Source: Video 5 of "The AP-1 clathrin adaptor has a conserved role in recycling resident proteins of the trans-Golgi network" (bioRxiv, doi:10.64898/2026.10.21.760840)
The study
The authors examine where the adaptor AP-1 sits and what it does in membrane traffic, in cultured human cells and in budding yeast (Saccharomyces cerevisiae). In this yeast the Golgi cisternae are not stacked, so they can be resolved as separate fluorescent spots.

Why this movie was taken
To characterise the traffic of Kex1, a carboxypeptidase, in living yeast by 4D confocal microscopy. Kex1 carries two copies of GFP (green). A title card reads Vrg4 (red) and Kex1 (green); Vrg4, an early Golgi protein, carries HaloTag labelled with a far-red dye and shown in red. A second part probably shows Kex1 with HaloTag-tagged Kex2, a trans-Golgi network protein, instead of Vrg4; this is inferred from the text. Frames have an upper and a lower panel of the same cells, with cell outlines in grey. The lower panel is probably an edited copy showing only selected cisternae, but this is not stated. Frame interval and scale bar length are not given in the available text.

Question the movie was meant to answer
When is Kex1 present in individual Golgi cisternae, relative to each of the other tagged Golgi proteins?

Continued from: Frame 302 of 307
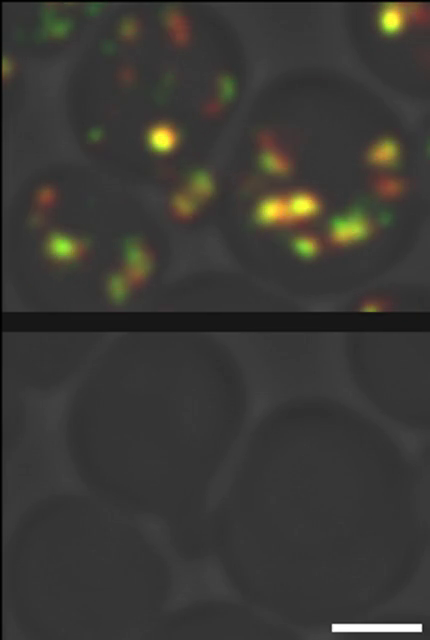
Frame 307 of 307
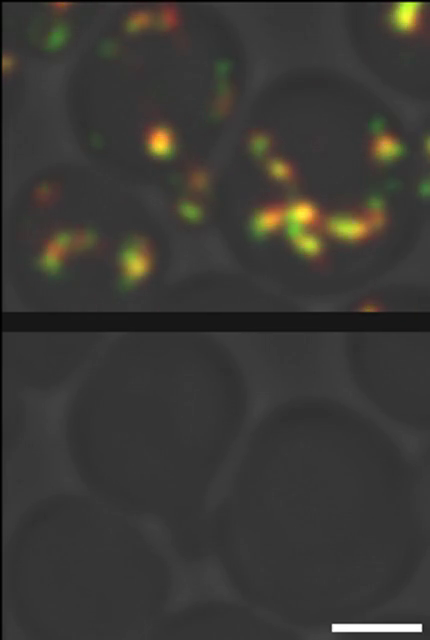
Kex1 and Kex2 remain together on most bright late cisternae to the end, with a few again shifting toward Kex2. In the upper-left cell, the compact cisterna that had become balanced stays so until about frame 304, then turns relatively Kex2-rich and dims slightly, so any Kex1 gain there was brief. In the lower-left cell, a compact, Kex1-rich cisterna becomes mixed and then spreads into a dimmer arc with more Kex2, perhaps as it starts to fragment. Both fit Kex1 leaving slightly first, although the interval is short and ratios fluctuate.

The crowded cisternae of the right-hand cell mainly rearrange, touching and separating while keeping both proteases, so they do not settle the order.

Overall, the movie places Kex1 arrival while Vrg4 is still leaving, and most of its residence alongside Kex2. The isolated Kex2 example shows nearly joint departure, so shared AP-1-dependent recycling is plausible, but AP-1 was neither labelled nor perturbed here.

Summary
Budding yeast Golgi cisternae mature individually: resident proteins arrive and leave while the cisterna persists. Here, cells contain cisternae of different ages side by side. Clock units are probably seconds, because frames are 2 units apart and the same kind of movie has been taken at 2 s intervals (PMC12458367).

In the Vrg4 part (frames 1-161), the isolated cisterna appears at clock 2 and accumulates Vrg4 without clear Kex1 until about 54. Kex1 is first seen weakly at 56-58, rises securely from 64, equals Vrg4 at about 72 and predominates at 74, while weaker Vrg4 remains. Vrg4 is undetectable by 82; Kex1 dims from 100 and is gone shortly after 116. Several crowded cisternae follow a similar course, including a large central body converting over frames 103-142.

In the Kex2 part (frames 162-307), Kex1 and Kex2 share most bright cisternae. The isolated one has traces of both at clock 4-8, gains both by 34-48, and loses both by 62.

Vesicles probably deliver recycled Kex1, while COPI removes Vrg4 and late carriers, perhaps made by AP-1 and clathrin, retrieve Kex1. None of these carriers was labelled.

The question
Kex1 is absent from the early, Vrg4-rich cisterna, arrives as Vrg4 is leaving, and persists after Vrg4 has gone. The isolated cisterna shows this clearly: a gap separates it from its converted neighbour during much of the main Kex1 rise (clock 64-70; notes at frames 67, 78 and 103). Across all the cells in that part, the Kex1 pattern follows the Vrg4 pattern by about 26-30 clock units.

Relative to Kex2, Kex1 arrives and departs at nearly the same time (frames 183, 203 and 232). Kex1 runs ahead by only about 1-3 units, both across all the cells and in the isolated cisterna, where both are lost together. The two proteases therefore share almost their whole residence.

The movie thus answers clearly for Vrg4 in one example, and shows near-synchrony with Kex2. One isolated cisterna per pairing cannot show variability, and AP-1 dependence was not tested here.

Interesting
Kex1 tends to run slightly ahead of Kex2. Its share of the combined signal is highest where cisternae are brightening (0.53), intermediate midway (0.50) and lowest where they fade (0.48), and the trend recurs through the movie. This does not require a separate route: proteins on one recycling pathway can leave at different times, perhaps by competing unequally for packaging (PMC12458367). Confidence is moderate for a small lead, low for its cause. Timing many isolated cisternae with fluorophores swapped, with and without AP-1, would test it.

Diffuse Vrg4 structures gather into a large body (frames 94-104) that then becomes Kex1-rich largely as a unit (frames 106-130). Older Kex1 cisternae beside it disappear meanwhile, and local Kex1 rises only about 1.6-fold or somewhat more, so cisternae of different ages may have fused, or merely clustered. Confidence is moderate for gathering, low for fusion. Photoconverting one cisterna and watching for mixing, or correlative electron tomography, would separate these.

Some Kex1-rich spots have little Kex2 and fade with at most brief traces of it (frames 183 and 203). They could be endosomes, cisternae that Kex1 reached first, or objects drifting in depth. Confidence is low. Adding an endosomal marker and a third Golgi marker, then tracking complete volumes, would identify them.

